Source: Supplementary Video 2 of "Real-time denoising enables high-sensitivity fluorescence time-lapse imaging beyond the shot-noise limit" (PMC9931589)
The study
The authors develop DeepCAD-RT, a self-supervised neural network meant to reduce photon shot noise in fluorescence time-lapse recordings, and test it on several animals and fluorescent sensors using a two-photon microscope.

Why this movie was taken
It is the test on dendrites and dendritic spines in cortical layer 1 (20–60 µm below the brain surface) of an awake, head-fixed transgenic mouse expressing the calcium sensor GCaMP6f (green, brighter when calcium rises). Single-plane imaging at 30 Hz, 33 ms per frame. Three rows show the same field at the same time: top, raw low-signal recording; middle, that recording after processing by DeepCAD-RT; bottom, a recording made simultaneously on a second detector collecting about ten times more photons, used as reference. The right column magnifies the boxed region of each row. Scale bars 20 µm (left) and 5 µm (right). The printed clock runs from 180.89 s to 198.65 s.

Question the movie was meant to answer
How do the structures and calcium signals seen in the processed recording compare with those in the raw and the ten-times-photon recordings, over time?

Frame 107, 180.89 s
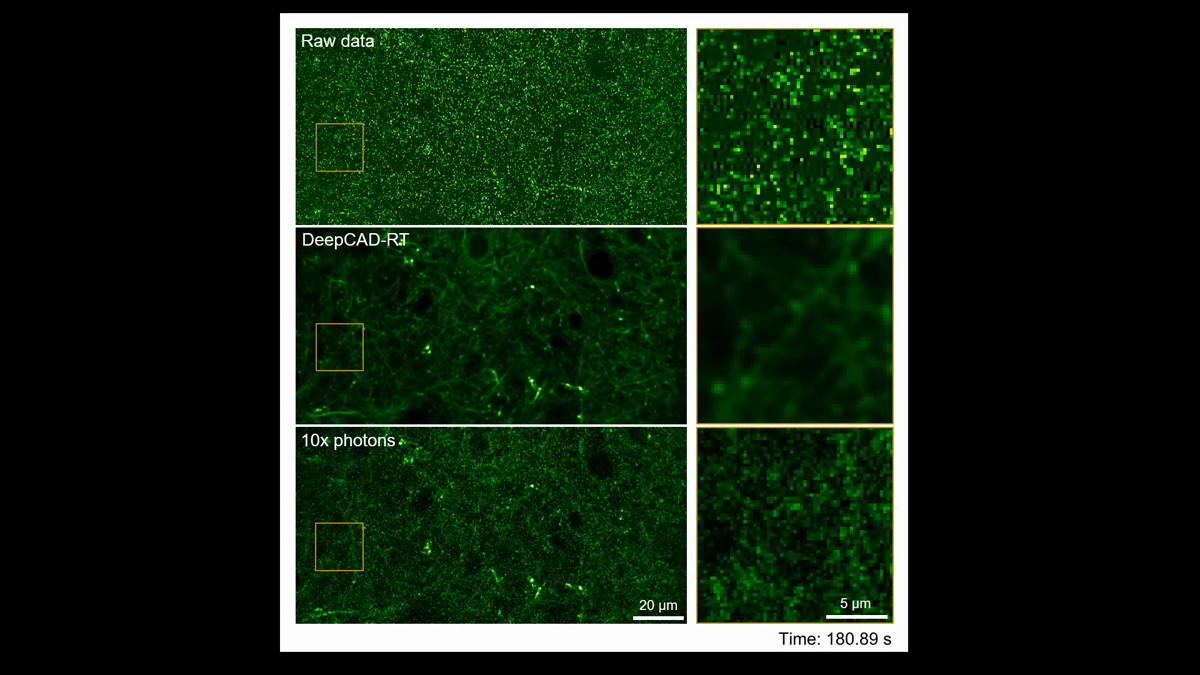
Layer 1 of the cortex holds few cell bodies. It is mostly a felt of fine neurites: the apical tufts of pyramidal neurons rooted deeper, and the axons that contact them, many onto dendritic spines. From other work, glutamate released onto a spine opens NMDA receptors and lets calcium into that spine, whereas back-propagating or dendritic spikes open voltage-gated channels and load whole branches. GCaMP6f binds this calcium and brightens within tens of milliseconds, then dims over hundreds. Structures this thin hold few sensor molecules and emit few photons in 33 ms, so the test is whether processing recovers both their shape and their calcium signals.

At this moment most of the neuropil is dim, consistent with resting calcium, while several short segments and puncta shine in both the processed and ten-times-photon rows, so they are real sources. One frame cannot say whether they are active or simply rich in sensor. The rounded dark gaps, up to about 10 µm across, are probably vessels or unlabelled cell bodies. The boxed neurites look quiet: processing shows a faint oblique process and small puncta, possibly spines or boutons, which the reference supports only as patchy signal and the raw frame barely at all.

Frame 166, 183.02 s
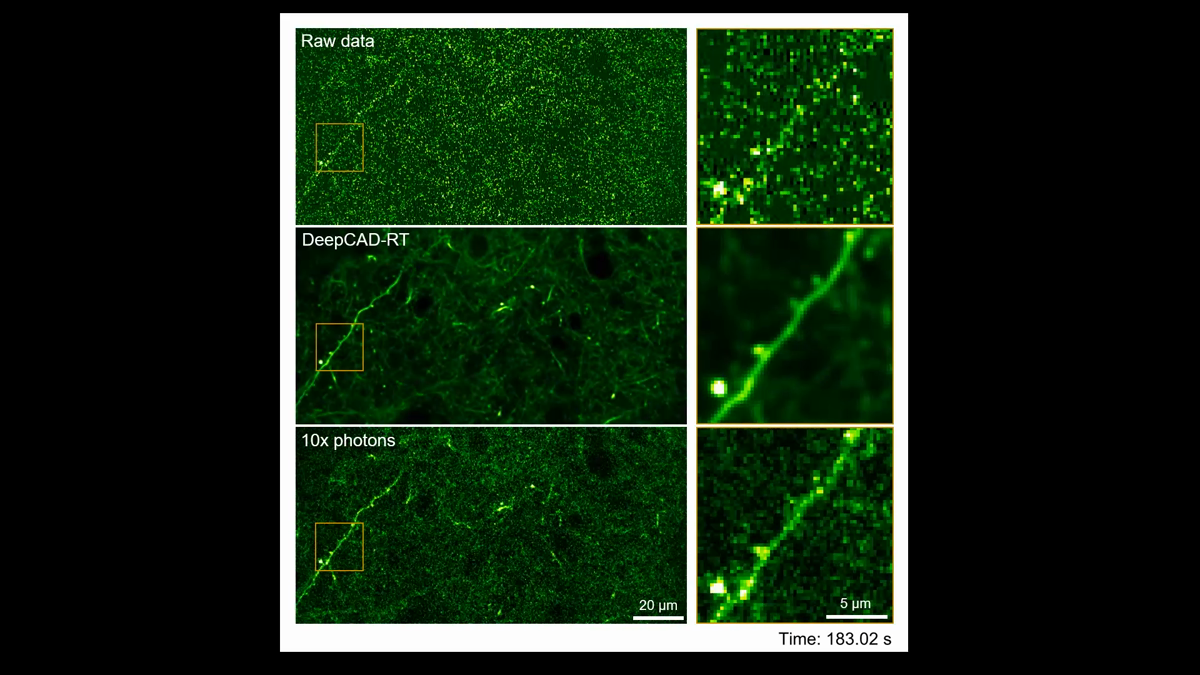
A dendrite crossing the box has just begun to load with calcium along about 70 µm. It stayed near rest until about 182.95 s, then brightened along its whole visible length within two or three frames, under 0.1 s, too quickly for growth. This branch-wide rise suggests a back-propagating or local dendritic spike opening voltage-gated channels; its direction was not resolved. Small protrusions beside the shaft are probably spines. The brightest, a rounded head about 1.5 µm off the shaft, sits where a faint punctum lay at rest. It may also be receiving synaptic input through NMDA receptors, but a bouton of another cell is possible, since no neck is visible.

The ten-times-photon row confirms the shaft, a spine and this head, and even the raw row now shows a dotted trace. Processing renders the shaft smoother than the beaded reference, so fine calcium differences along it remain uncertain.

Elsewhere, several segments bright at 180.89 s have dimmed and others have lit, so those were transient activity. One punctum bright at both moments fell to about half in between, so abundant sensor alone does not explain it either.

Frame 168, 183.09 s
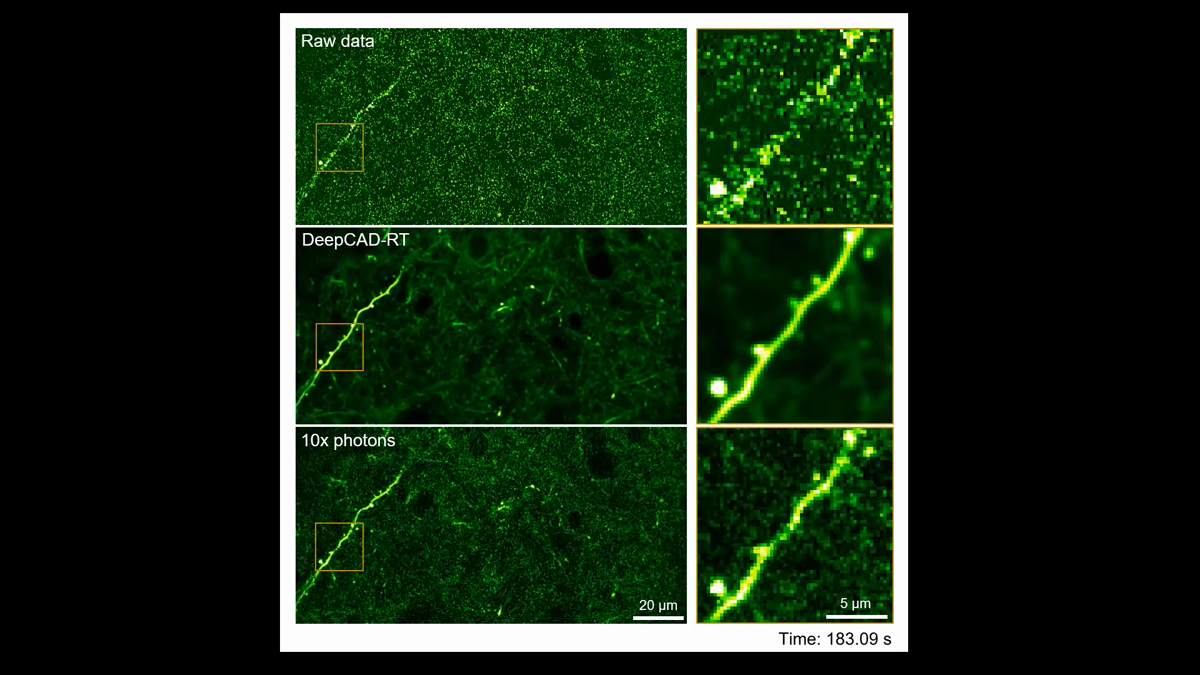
The dendrite is still loading: its GCaMP6f signal climbs through each 33 ms frame along the whole visible branch, with no travelling front. This supports a branch-wide electrical event, because calcium diffusing from one spine would spread over only a few micrometres in this time. The climb may reflect continued calcium entry, perhaps from a burst of spikes, or GCaMP6f still catching up with calcium that entered earlier. The surrounding neuropil does not brighten with it, which argues against a whole-field shift in focus.

A small punctum about 1.5 µm from the shaft, opposite the bright head, brightens in step with the dendrite in both the processed and reference rows. It is therefore probably a spine sharing this spike. The bright head reached display maximum before the shaft, but in the reference both left baseline in the same frame, near 182.99 s. Its larger signal explains that order as well as earlier synaptic input would, and saturation hides any further rise.

The reference confirms the branch's rapid rise, so processing has not invented it, while the raw trace remains broken.

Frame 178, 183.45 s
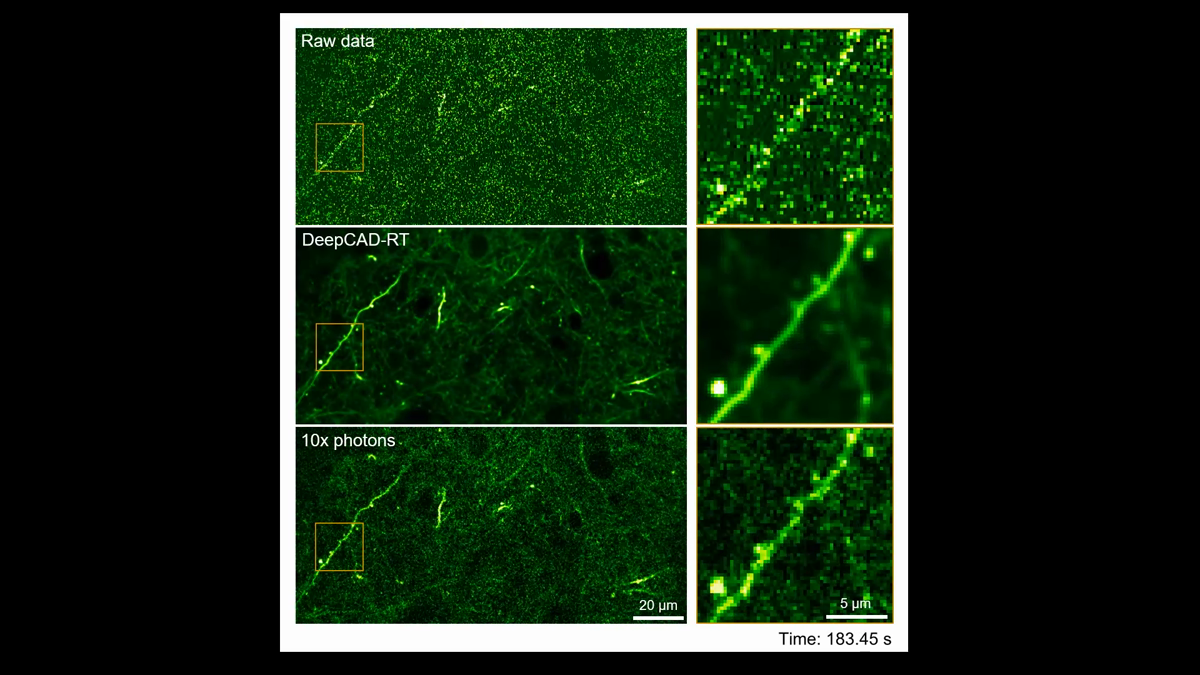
The dendrite has passed its calcium peak, reached at about 183.15–183.22 s, and is now clearing the load. Its shaft dims along the whole visible length without thinning or breaking up, as expected if the spike or burst has ended and pumps are removing calcium while GCaMP6f releases what it bound. The bright head still sits near display maximum, so its decay is partly hidden. The small punctum on the other side peaks slightly later than the shaft, holds until about 183.35 s and has only begun to fall by 183.45 s. That weakens my reading that it simply shares the branch's spike: it may clear calcium more slowly, receive its own input, or be another cell's bouton.

Meanwhile, other neurites fire on their own schedules. From about 183.2 s, a process roughly 15 µm long and a forked one far across the field light up in the processed and reference rows, and faintly in raw. These opposite changes argue against focus drift. In the box, a faint second process begins to emerge; its brightest head steps up at about 183.22 s in both rows. A neurite beside a dark gap far across the field makes a small rise in the same frames.

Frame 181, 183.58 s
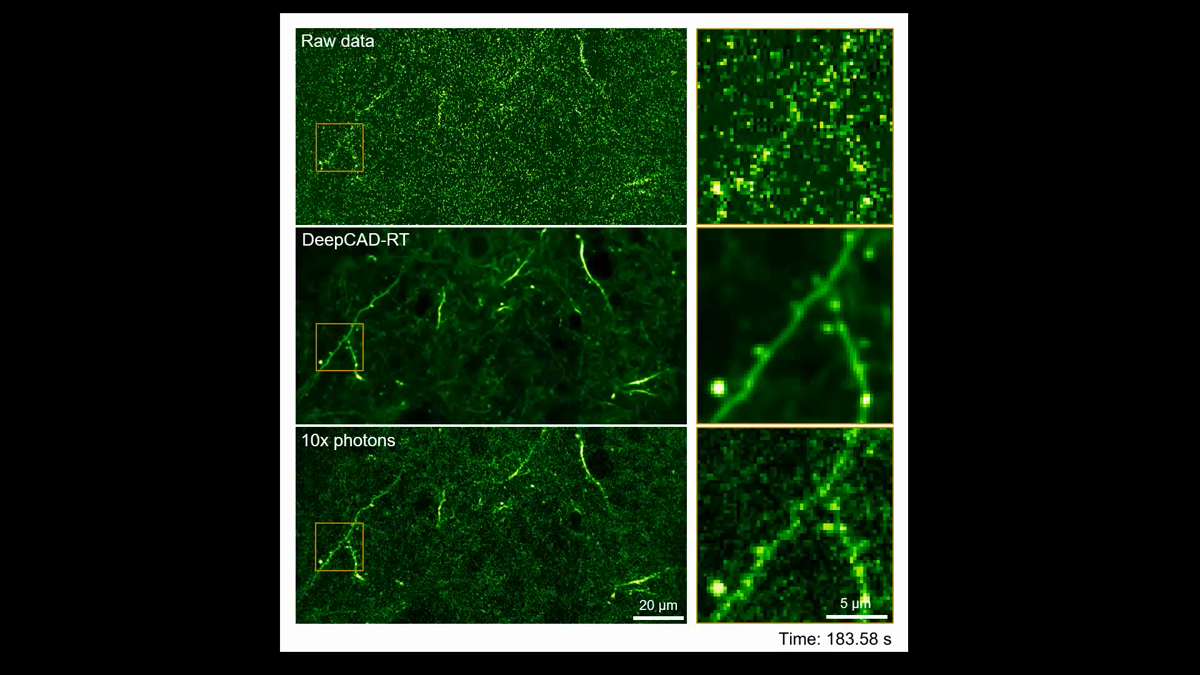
A second dendrite is now loading with calcium while the first clears its own. After its small step near 183.2 s, the faint process in the box brightens strongly along its visible 15 µm or so within about 0.13 s, with no resolvable front, again suggesting a branch-wide spike. Small heads about 1 µm from its shaft, probably spines, brighten with it. The reference shows the shaft and the clearest heads, and raw now gives a broken trace, so the process is real. It seems to end near the first dendrite, but its main rise comes nearly half a second later, which argues against one shared spike; it may belong to another cell or to an independently active branch.

About 90 µm away, a neurite curving past a dark gap lights along about 30 µm, even in raw. It made the same small early rise and now climbs in the same frames as the second dendrite. Branches of one tuft often load together in other recordings (PMC6974354), so these two could be siblings, although shared input is possible.

The first shaft keeps dimming, and its small opposite punctum now fades too, favouring slower clearance over sustained input. The large head is only starting to leave display maximum, and the earlier 15 µm process dims.

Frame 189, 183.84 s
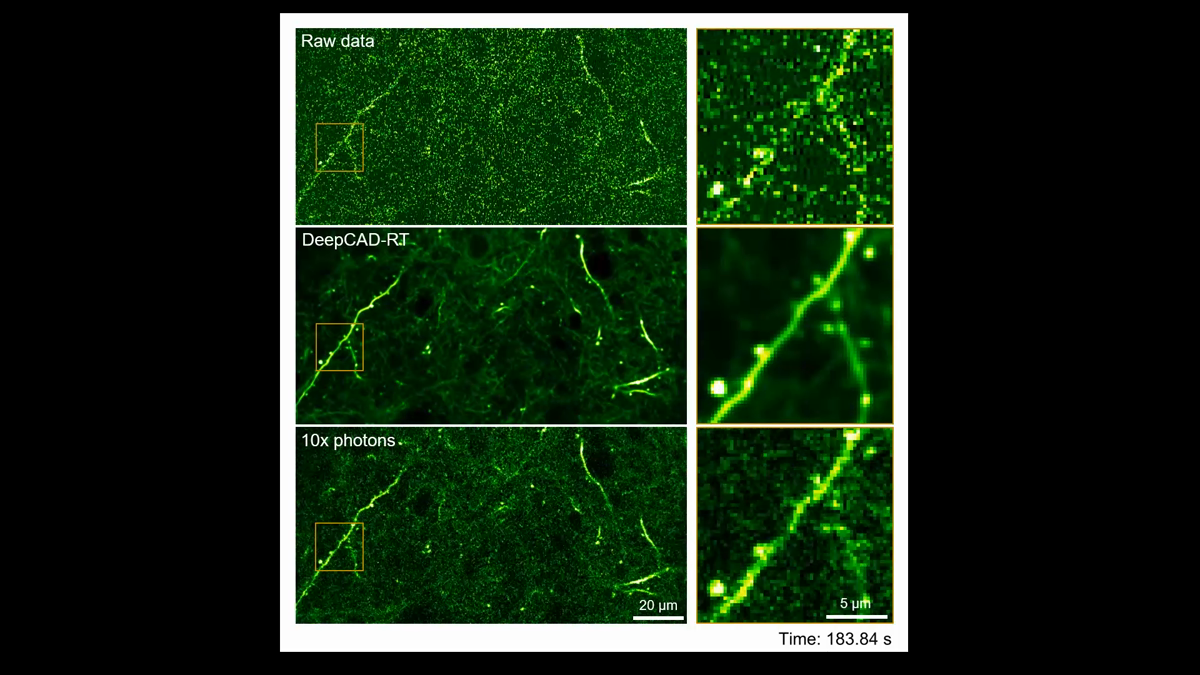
The first dendrite fires again before it has fully cleared its earlier load. Its GCaMP6f signal falls until about 183.75 s, then climbs within two or three frames along all 70 µm or so of visible shaft, with no resolvable front. This fits a second branch-wide spike or burst, roughly 0.6 s after the first. The large head had dropped well below display maximum by 183.71 s in both rows and now returns to it, so most of its light is transient calcium. The small opposite punctum rises again too, as clearly in the reference as the shaft; this second pairing favours a spine sharing the branch's spikes.

The second dendrite peaks around 183.6–183.7 s, then dims as the first reloads, and the neurite past the dark gap has also stopped rising. Neither joins this spike, which strengthens the case for another cell or an independent branch.

Across the field, a neurite about 14 µm long loads from around 183.68 s, while others fade. The ten-times-photon row brightens in the same frames as the processed one, so processing does not visibly delay this rapid reload; raw shows it too, but broken.

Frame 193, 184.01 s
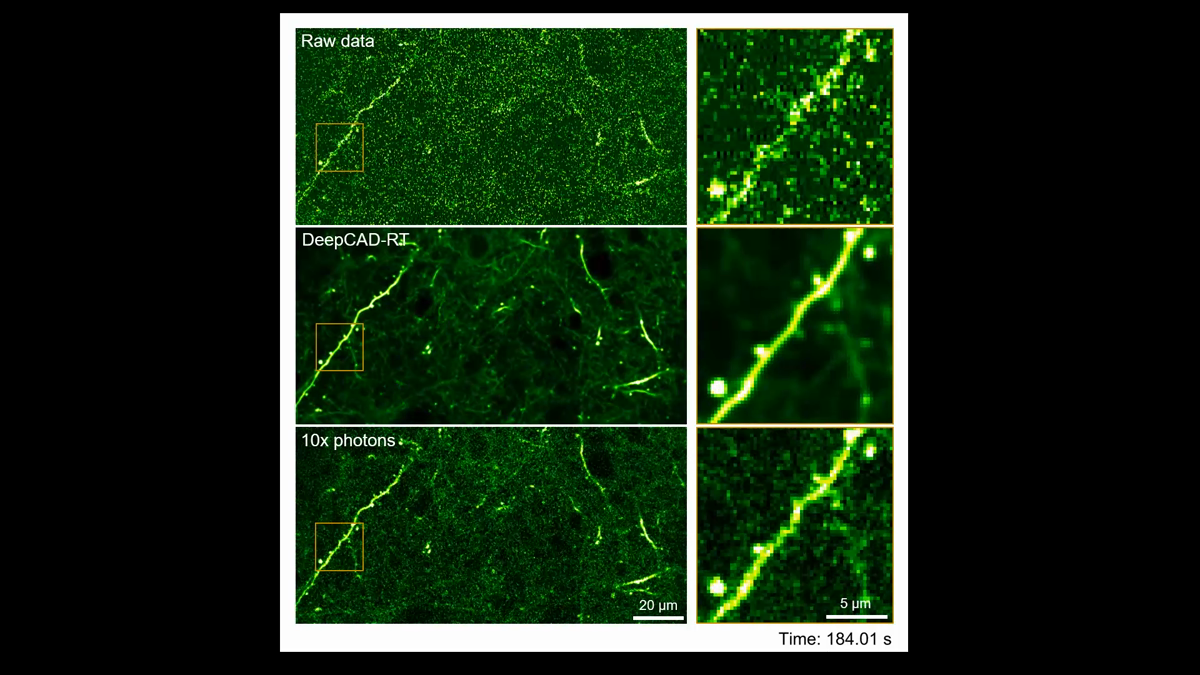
The first dendrite keeps loading from its second spike or burst. Its GCaMP6f signal climbs until about 183.94–183.98 s and then levels off, with the stretch near the large head at display maximum. From other work, GCaMP6f can peak within tens of milliseconds of a single spike, so a climb of about 0.2 s suggests several spikes adding to uncleared calcium, although clipping could hide the true peak there. At its far end the signal now reaches several micrometres further, where a short crossing segment also lights in the processed and reference rows. This could be the dendrite's distal continuation or a separate neurite.

The small opposite punctum climbs with the shaft in the reference and processed rows alike, so its second rise is firmly supported, and a spine is the likelier reading. A protrusion on the other side also brightens, and the reference now shows a link to the shaft.

The second dendrite keeps clearing its calcium, and its heads fade with it. The neurite curving past the dark gap also dims, so these two again behave alike and neither follows the first dendrite's burst.

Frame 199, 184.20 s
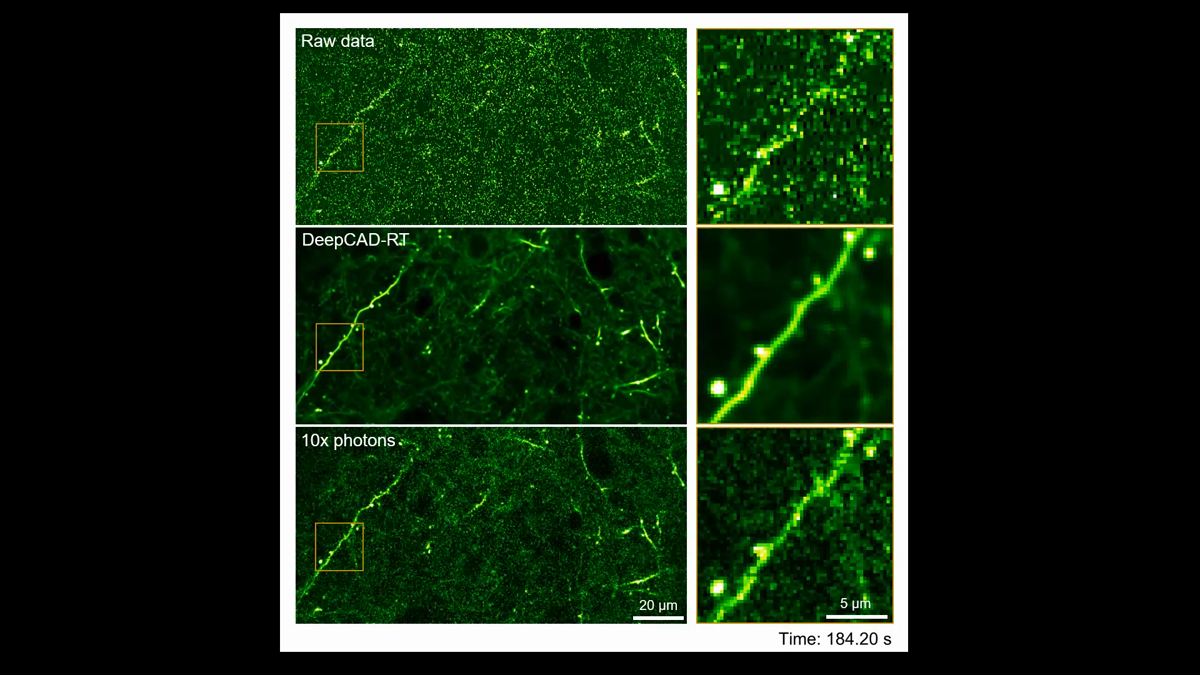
The first dendrite has ended its second spike or burst and is clearing calcium again. Its shaft stays near maximum until about 184.07 s, then dims along the whole branch, with no part visibly leading. This fits calcium entry stopping everywhere together, with pumps and buffers now dominating; part of the fading is GCaMP6f unbinding.

Its protrusions do not all follow. The head touching the shaft near the large saturated head stays bright in the processed and reference rows, while the one farther along fades with the shaft. The first may have had its own synaptic input, or may simply clear more slowly. The second dendrite has sunk almost to background.

Between about 184.07 and 184.14 s, several short neurites across the field load with calcium, including two beside the still-bright forked group and one near the edge of the field. The reference confirms them and raw shows traces. Their near-simultaneous onset could mean shared input or branches of one cell, but a visible connection is lacking.

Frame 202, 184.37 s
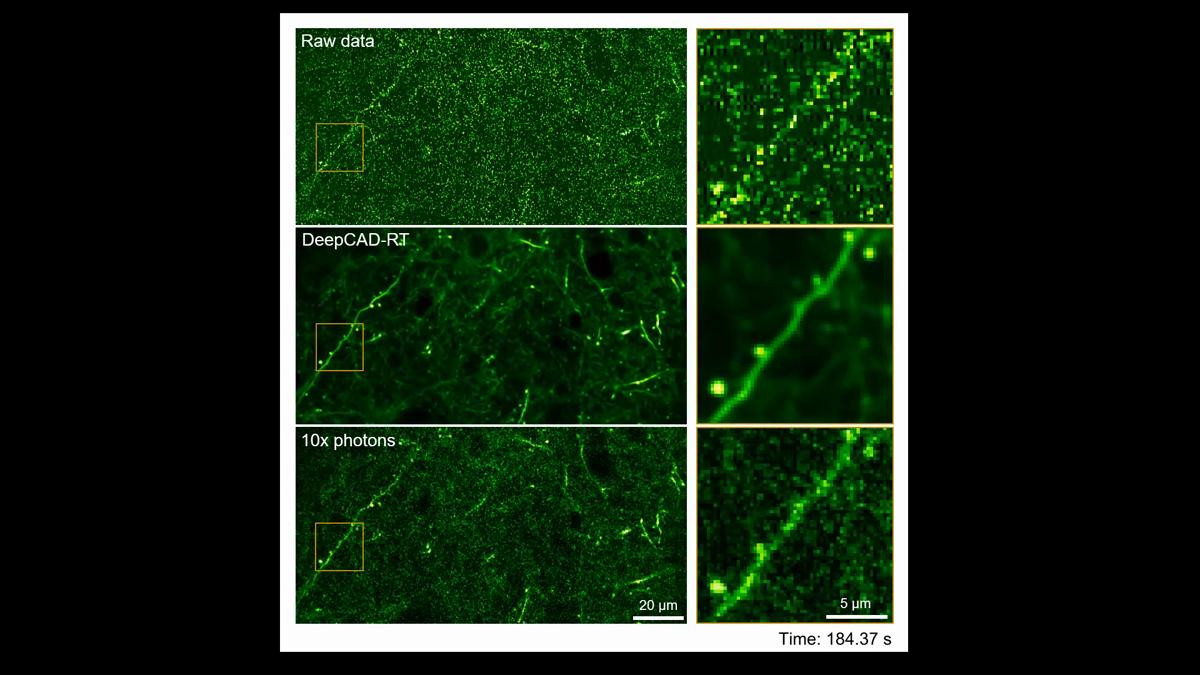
The first dendrite keeps clearing the calcium from its second burst. Its GCaMP6f signal falls steadily along the whole visible branch, with no reload, as expected if pumping now outpaces entry everywhere. The large head drops below display maximum again in both the processed and reference rows, as it did between the two bursts, so its signal follows calcium rather than just abundant sensor. The head touching the shaft also fades, favouring slower clearance over continuing input; the reference now shows it well above the shaft but falling.

Other neurites load as this one empties. From about 184.3 s, five short ones begin to rise in the same frames: one about 13 µm long at the lower field edge, one near a dark gap, a small one beside the box, one in mid-field and one toward an upper corner. The reference confirms them. Their joint start, while the first dendrite fades, points to branches of one tuft or to shared input rather than a change of focus. Within the forked group, one process dims while its neighbour brightens, weakening the idea that they are branches of one cell sharing a spike. Raw barely retains the first dendrite.

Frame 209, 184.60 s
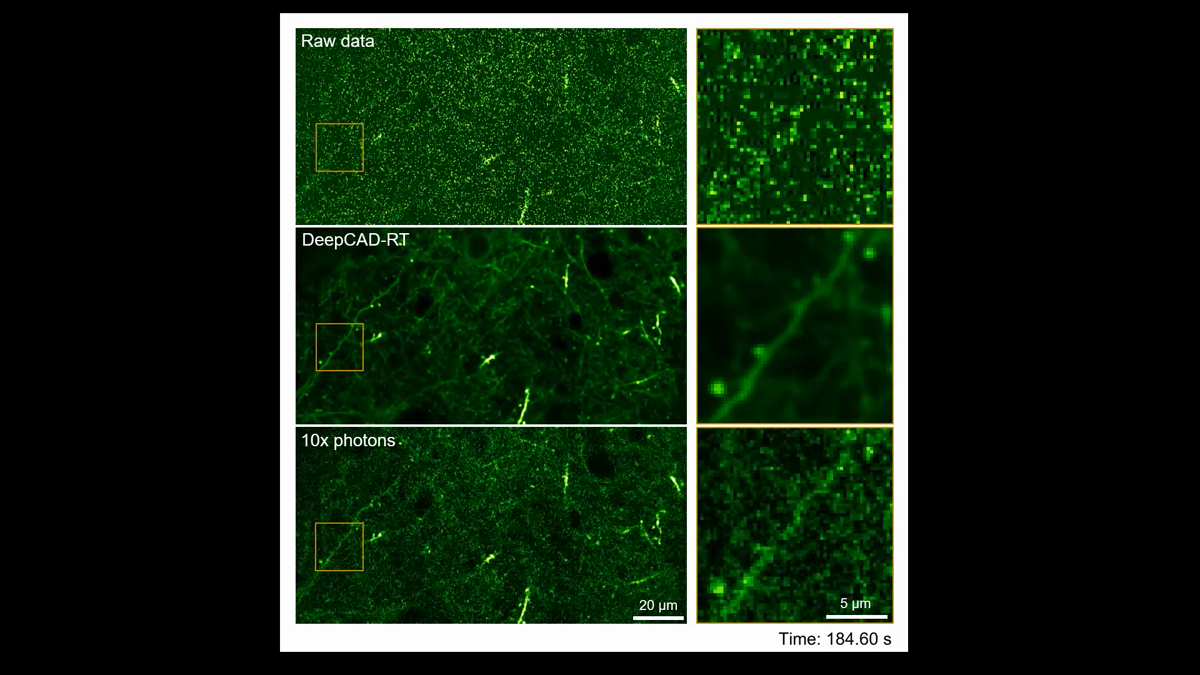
The first dendrite is nearing rest after its second burst, its calcium still clearing with no reload. Its whole shaft dims smoothly after processing, with a time constant near 0.3 s, while the reference turns patchy and raw loses it by 184.60 s. The large head fades too. It stays brighter than the shaft, but once off display maximum it falls at a broadly similar fractional rate, so more sensor or a larger calcium rise can explain its lag without slow clearance. The touching head also fades.

Meanwhile the five short neurites climb as one. Those in mid-field, at the lower edge, beside the dark gap, toward the upper corner and beside the box rise together, peak together near 184.53–184.6 s, and are confirmed by the reference, several even in raw. They lie up to about 120 µm apart and no connection is visible in this plane. The simplest reading is one neuron's tuft dipping through the focal plane in pieces, since sibling tuft branches usually load together in layer 5 neurons (PMC6974354); tightly shared input is the alternative. Much of the forked group dims, so activity differs between such groups even though it is shared within one.

